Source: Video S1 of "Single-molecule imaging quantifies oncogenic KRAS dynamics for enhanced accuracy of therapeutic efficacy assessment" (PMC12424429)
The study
The authors use single-molecule fluorescence imaging in living human colorectal cancer cells to follow wild-type and oncogenic mutant KRAS and its signalling partners at the plasma membrane, before and after EGF, and with targeted drugs.

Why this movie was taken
It is part of the basic description of wild-type KRAS. SW48 cells sparsely express KRAS WT fused to the fluorescent protein tdStayGold, kept at low levels so that individual spots can be followed. Cells were serum-starved for 1 h, then given 10 nM EGF. Total internal reflection fluorescence (TIRF) microscopy views the basal plasma membrane facing the coverslip, at 37°C. Single greyscale panel; bright spots are the tagged KRAS molecules. Recorded at video rate (33 ms per frame), replayed in real time after a title card; the paper describes such recordings as 10 s long. The linked figure was recorded 3.5 min after EGF; that this movie has the same time point is likely but not stated. No clock is printed. Scale bar 5 µm.

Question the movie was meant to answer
How do individual wild-type KRAS molecules move at the plasma membrane after EGF stimulation?

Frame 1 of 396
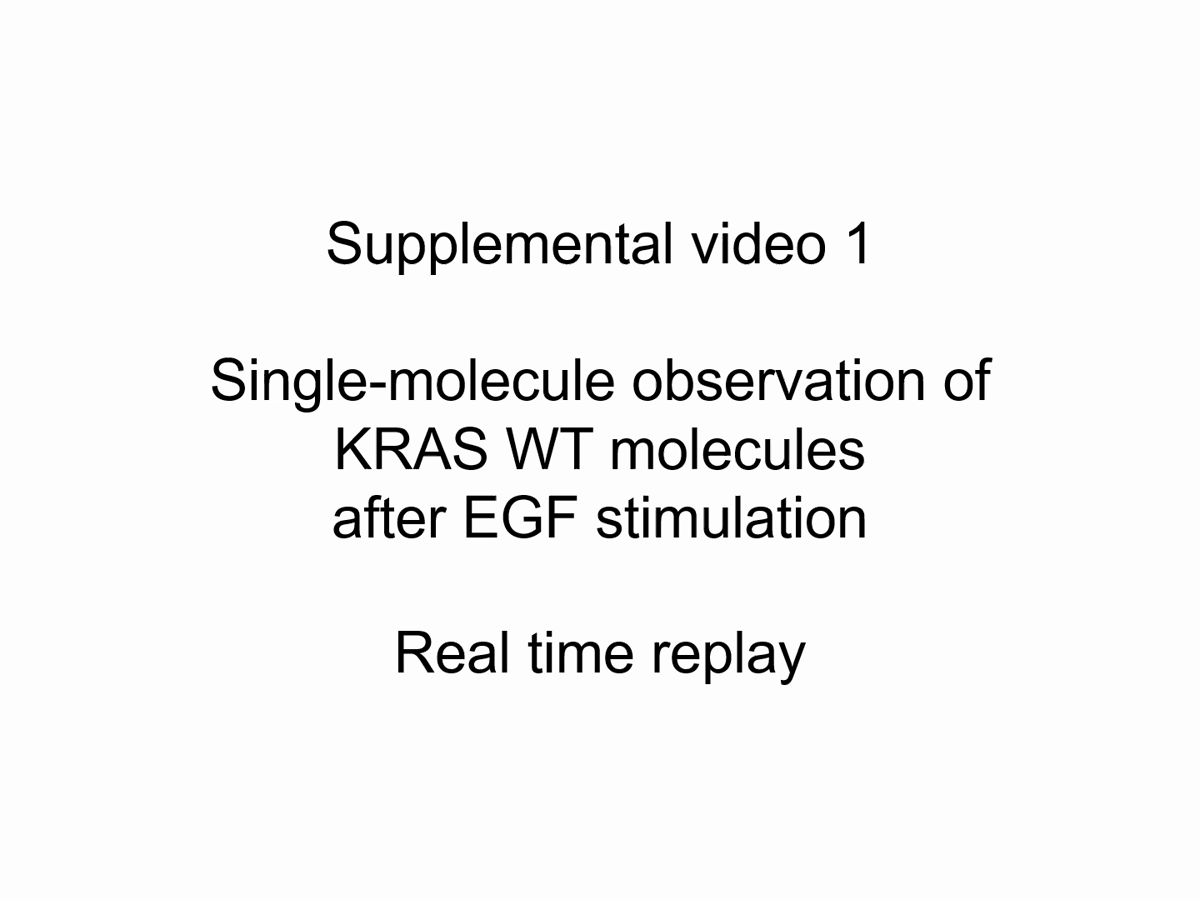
KRAS is a small GTPase that works as a switch on the inner face of the plasma membrane. It is held there by a lipidated tail (in KRAS4B, the major isoform, a farnesyl group plus a lysine-rich stretch that favours acidic lipids such as phosphatidylserine), an anchor weak enough to let molecules diffuse sideways and exchange with the cytosol. From other work, EGF-bound EGFR recruits GRB2 and SOS, which loads KRAS with GTP. Active KRAS then recruits RAF to start the MEK-ERK cascade, until GAPs such as neurofibromin speed GTP hydrolysis and switch it off.

Serum starvation should have lowered this signalling in the SW48 cells before EGF raised it again. The experiment asks how single wild-type molecules then move: freely, slowed or briefly trapped, perhaps where they meet effectors, regulators, lipid domains or cortical barriers. Sparse tdStayGold-KRAS reports position and residence at the basal membrane, not whether a molecule carries GTP, and a spot can vanish by unbinding or by bleaching.

No cell is visible yet. The title card establishes only that the molecules are wild-type KRAS after EGF, replayed in real time, so the membrane should already be stimulated, and this movie has no pre-EGF baseline for comparison.

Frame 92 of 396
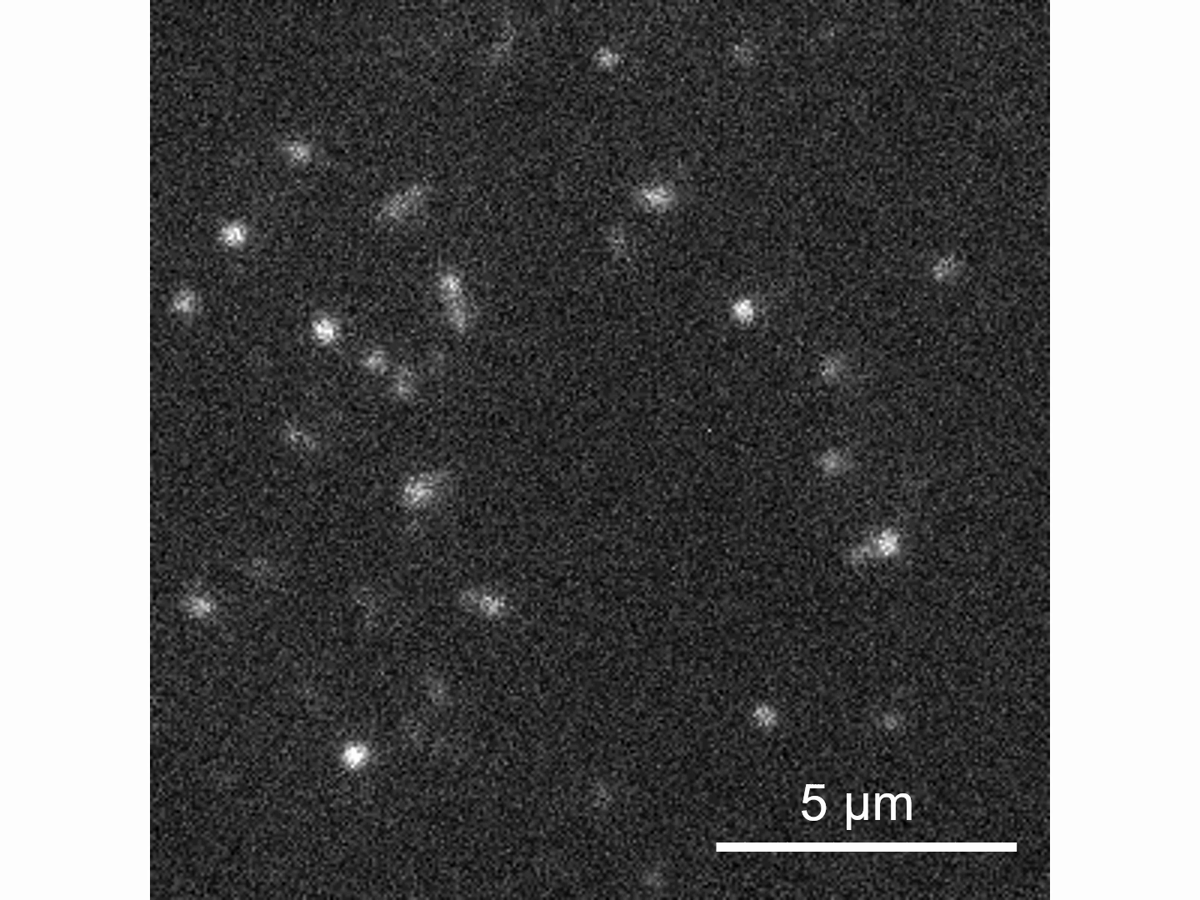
Wild-type KRAS is now visible on the basal membrane of a stimulated SW48 cell, as roughly 30-35 separate spots over about 15 × 15 µm, some of them very faint. Tagged molecules are only a sample, because the cell's untagged KRAS is invisible.

The molecules probably differ in mobility. Some give compact, bright spots, as expected if they barely moved during the exposure. Others are drawn out to about 1 µm, as expected if they diffused while light was collected: at around 1 µm²/s, close to the fast state measured for KRAS4B in HeLa cells (PMC7060043), a molecule travels about 0.4 µm in 33 ms. Two close neighbours could also make a long spot, and faintness alone may only mean a lost fluorophore, so one frame cannot settle this.

The compact molecules may be briefly held by effectors, regulators, lipid nanodomains or cortical barriers, but their GTP state is unknown. Brightness alone does not show clustering, since each tag carries two fluorophores and either can bleach.

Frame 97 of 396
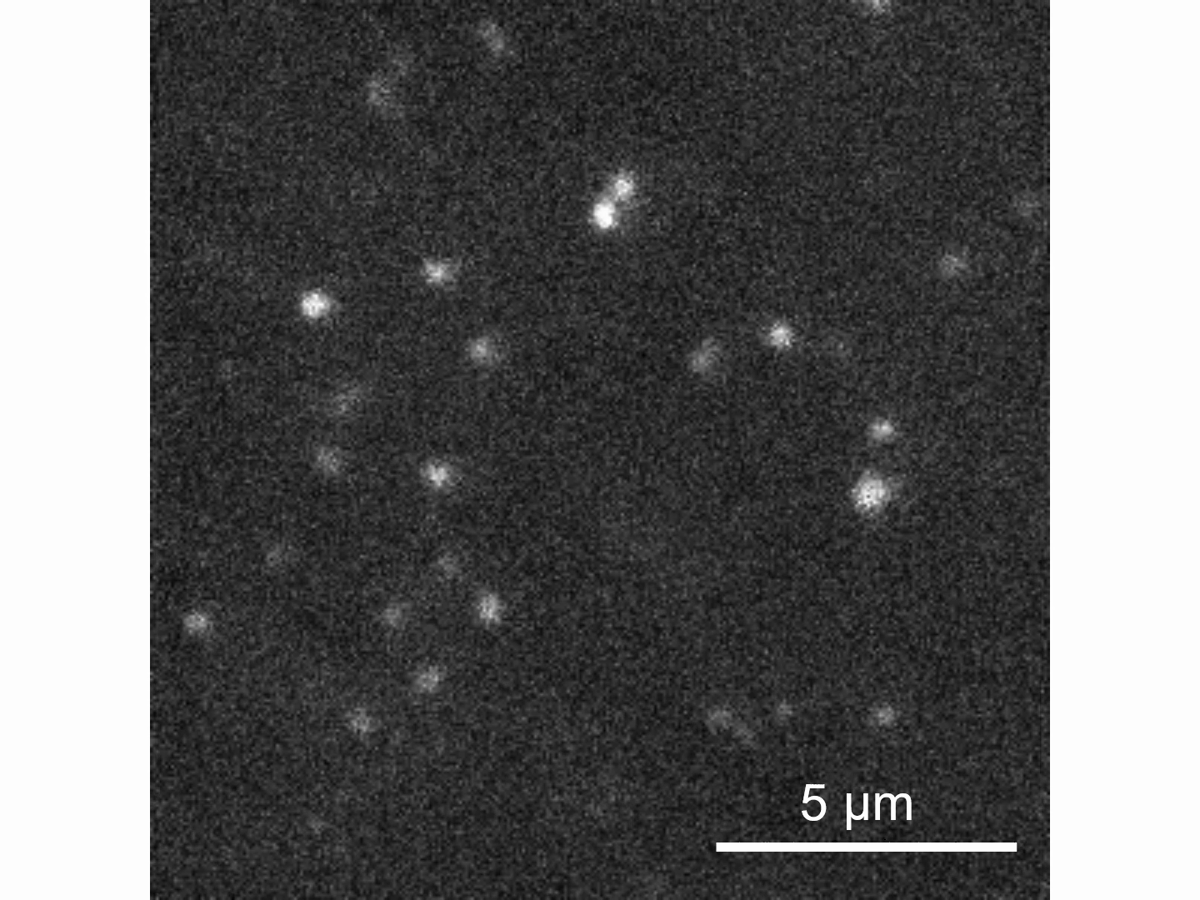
Wild-type KRAS molecules are diffusing sideways on the inner leaflet, but not all alike: within about 0.15 s one central molecule wanders roughly 1.1 µm and dims, while others stay nearly put. The faint molecule above the scale bar shifts only about 0.15 µm, so a dim spot need not be a moving one and displacement over several frames is the better test. Brief holding by a partner, lipid domain or cortical barrier would fit, though a slow stretch this short arises readily by chance.

Two molecules in the upper centre close into one very bright spot, then separate again within about 0.1 s. That could be a short-lived complex or KRAS molecules simply passing below the resolution limit. Near the opposite cluster on the right, two neighbours similarly merge into a broad spot.

The bright lower-left molecule stays put for the first frames, then fades and shifts about 0.6 µm. Release from a brief hold would fit, but so would ordinary diffusion with blur or loss of one fluorophore dimming it.

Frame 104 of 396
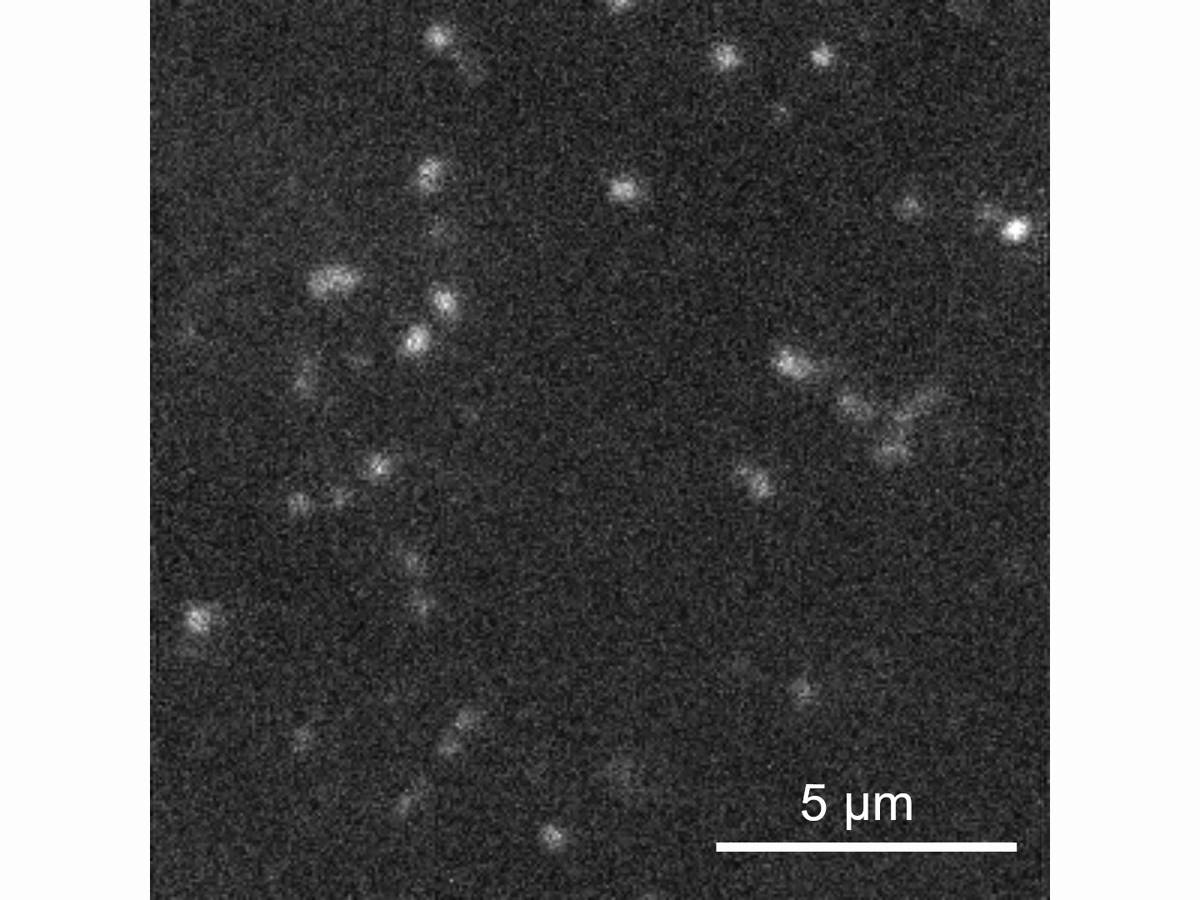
Wild-type KRAS keeps diffusing along the inner leaflet, and over about 0.23 s its encounters are forming and breaking up. Two molecules in the upper left start about 1.5 µm apart, overlap briefly, then resolve again about 0.8 µm apart. Such a quick parting fits a chance crossing at least as well as a short-lived complex. The very bright spot on the right gives way within about one frame to dim, drawn-out signals, so its molecules probably dispersed, though fluorophore loss could add to this. Of the upper-centre pair, only one member remains in place.

At the upper right a bright molecule travels about 1.2 µm in an almost perfectly straight line and then stops. Diffusion on an open sheet rarely looks like this, so KRAS is probably moving inside a thin process of the cell, such as a filopodium or retraction fibre.

Holding is seen too: a molecule near the bottom edge appears partway through and then stays within about 0.1 µm for 0.1 s, though that is short enough for chance. The leftmost molecule wanders about 0.5 µm and returns near its start, which ordinary diffusion can also do.

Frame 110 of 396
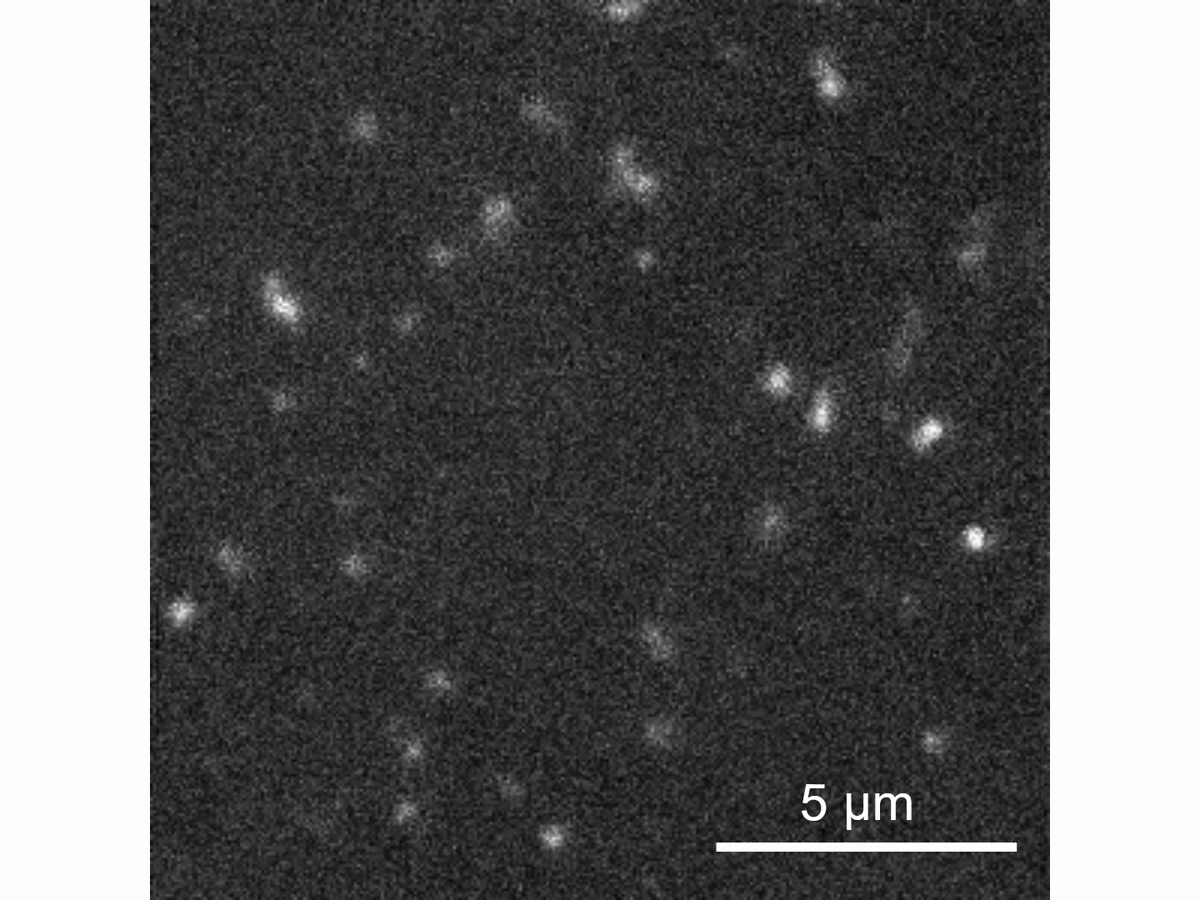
Wild-type KRAS behaves differently at the cell's margin and on its flat base within this 0.2 s. The bright molecule at the upper right stays within about 0.1 µm for roughly 0.13 s, then dims and moves 0.8 µm back along the same straight line it came out on. A thin process that confines diffusion to one dimension explains both the pause at its outer part and the return, without needing release from a binding partner.

True holding is better supported elsewhere. The molecule near the bottom edge stays within about 0.1 µm throughout, and a dim molecule left of centre keeps within about 0.05 µm, where free diffusion at 1 µm²/s would carry each about 0.9 µm.

On the right, a compact spot appears with no clear near neighbour beforehand, then brightens in place. It may have landed from the cytosol, although a fluorophore turning on would look similar.

The upper-left pair widens from 0.8 to about 1.3 µm before fading, supporting a chance crossing. Beside it, a bright, sometimes elongated signal travels about 1 µm and then slows. Two KRAS molecules moving together would fit, but a close encounter or one twin-fluorophore tag remains possible.

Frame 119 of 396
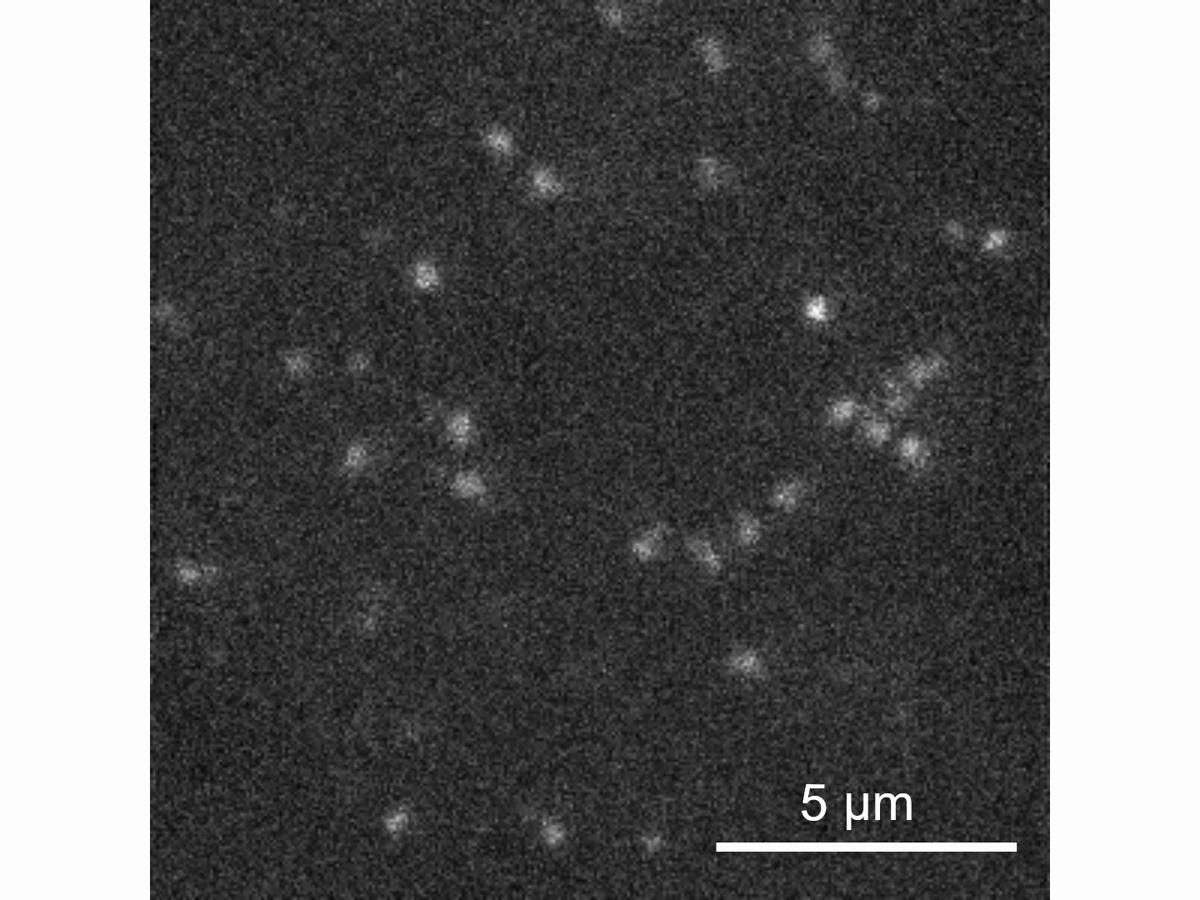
Wild-type KRAS is exchanging between holding and release, and this 0.3 s shows several holds starting or ending. The molecule near the bottom edge is still within about 0.2 µm of its site, although it dims midway, so its site now looks like a real trap, unless a second molecule replaced it there. The dim molecule left of centre also keeps its place to within about 0.05 µm for most of the interval. The faint molecule above the scale bar stays within about 0.1 µm for 0.23 s, then shifts about 0.5 µm and is gone, so it was probably let go before it unbound or bleached. The presumed new arrival on the right dims in place and vanishes within 0.1 s, so its stay was short or its fluorophores bleached.

In the centre, a molecule appears within one frame with no clear neighbour closer than about 1.9 µm, which probably means it landed from the cytosol. It brightens, then drifts only about 0.6 µm, as if slowed by a partner.

On the left, two molecules merge into a very bright spot, then lie about 1 µm apart within 0.07 s, again fitting a chance encounter or a fleeting complex.

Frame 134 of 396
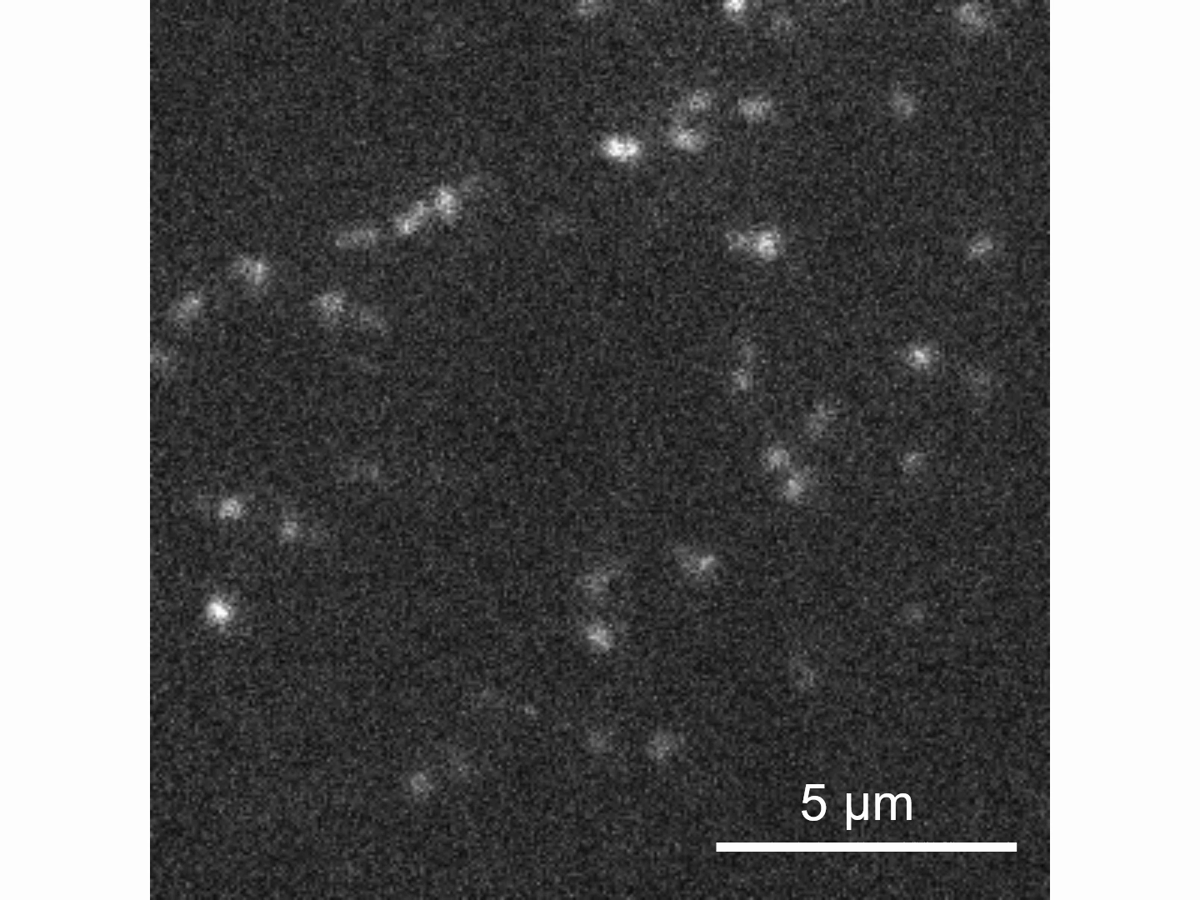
Wild-type KRAS now gives its longest candidate for joint movement. In the upper centre, an elongated signal appears beside or from a lone molecule, condenses into the brightest spot, then elongates again. It stays bright for about 0.33 s while wandering 1.3 µm net, about as far as free diffusion would take it. Two or more molecules travelling together would fit better than a chance crossing, but such an object is mobile, not trapped, and brightness alone cannot count KRAS.

Holding strengthens left of centre: the dim, fixed signal there becomes two to three times brighter for about 0.4 s while staying within about 0.1 µm, then dims again. A second KRAS molecule visiting the same small site would explain this, although one tag recovering and losing a fluorophore is possible.

Near the bottom edge, one molecule roams back and forth over about 0.8 µm throughout the 0.5 s, always on the same straight line. This looks like diffusion along a thin process at the cell's margin rather than confinement in a domain.

The arc of molecules in the lower centre disperses, so it was probably a chance alignment. A central patch stays sparse, which chance could explain.

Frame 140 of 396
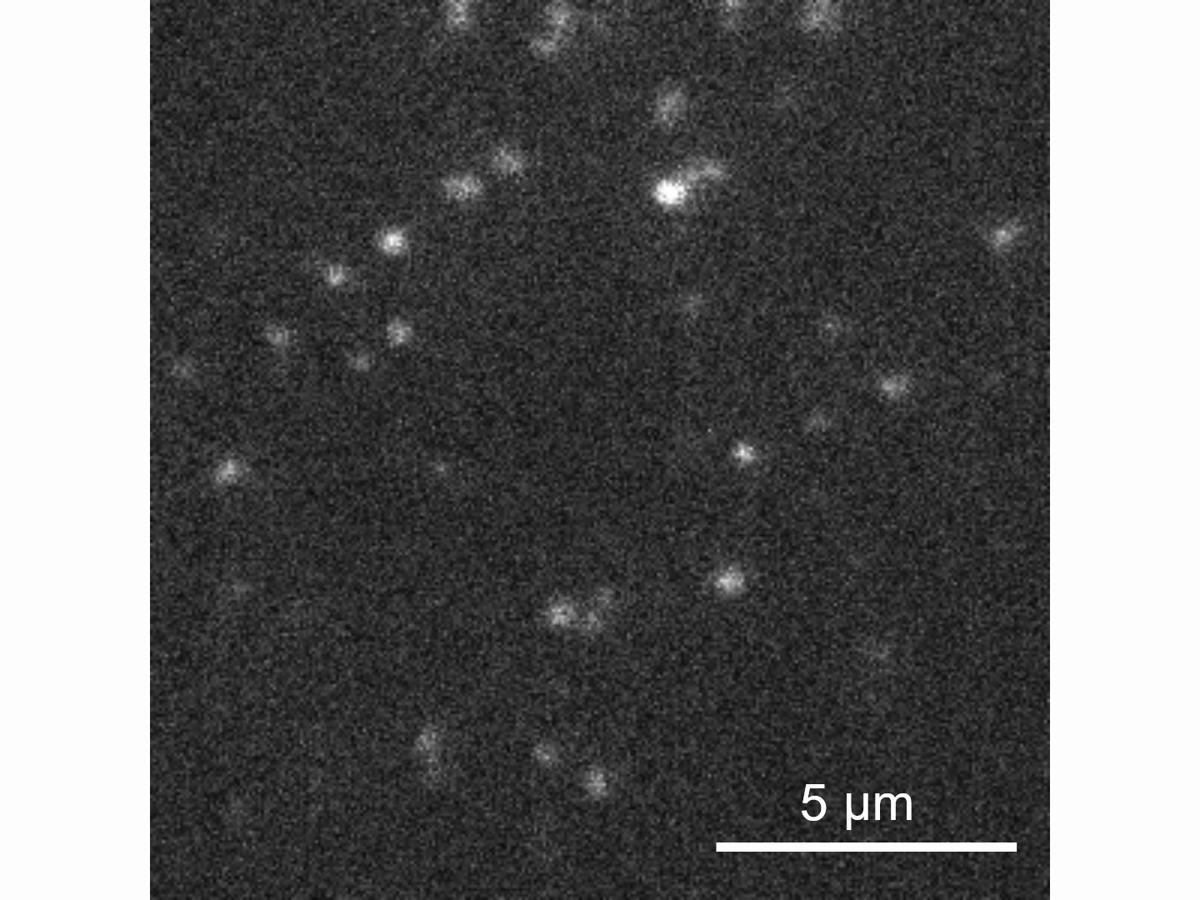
Wild-type KRAS is unevenly spread over this membrane at the moment: molecules in the upper left keep to a slanting row beside the sparse central patch for the whole 0.2 s, shifting position but hardly entering it. So short a pattern could be chance or a temporary obstacle in the cortex; a fold or a lifted patch of membrane is also possible, and faint signals inside it suggest it is not bare.

Just below the row, the fixed dim signal stays within about 0.05 µm for 0.17 s. This site has now been occupied almost continuously for about 1.3 s, when free diffusion at 1 µm²/s would carry a molecule more than 2 µm, so a bound partner or very small trap holds KRAS there, one molecule or successive ones.

The very bright upper-centre object travels about 1.1 µm net and stays bright, which supports an assembly lasting tenths of a second, though molecule number remains unknown. A dimmer KRAS neighbour stays beside it, overlapping it before they lie about 0.7 µm apart. The bright lower-left molecule dims sharply within one frame, probably through release or bleaching.

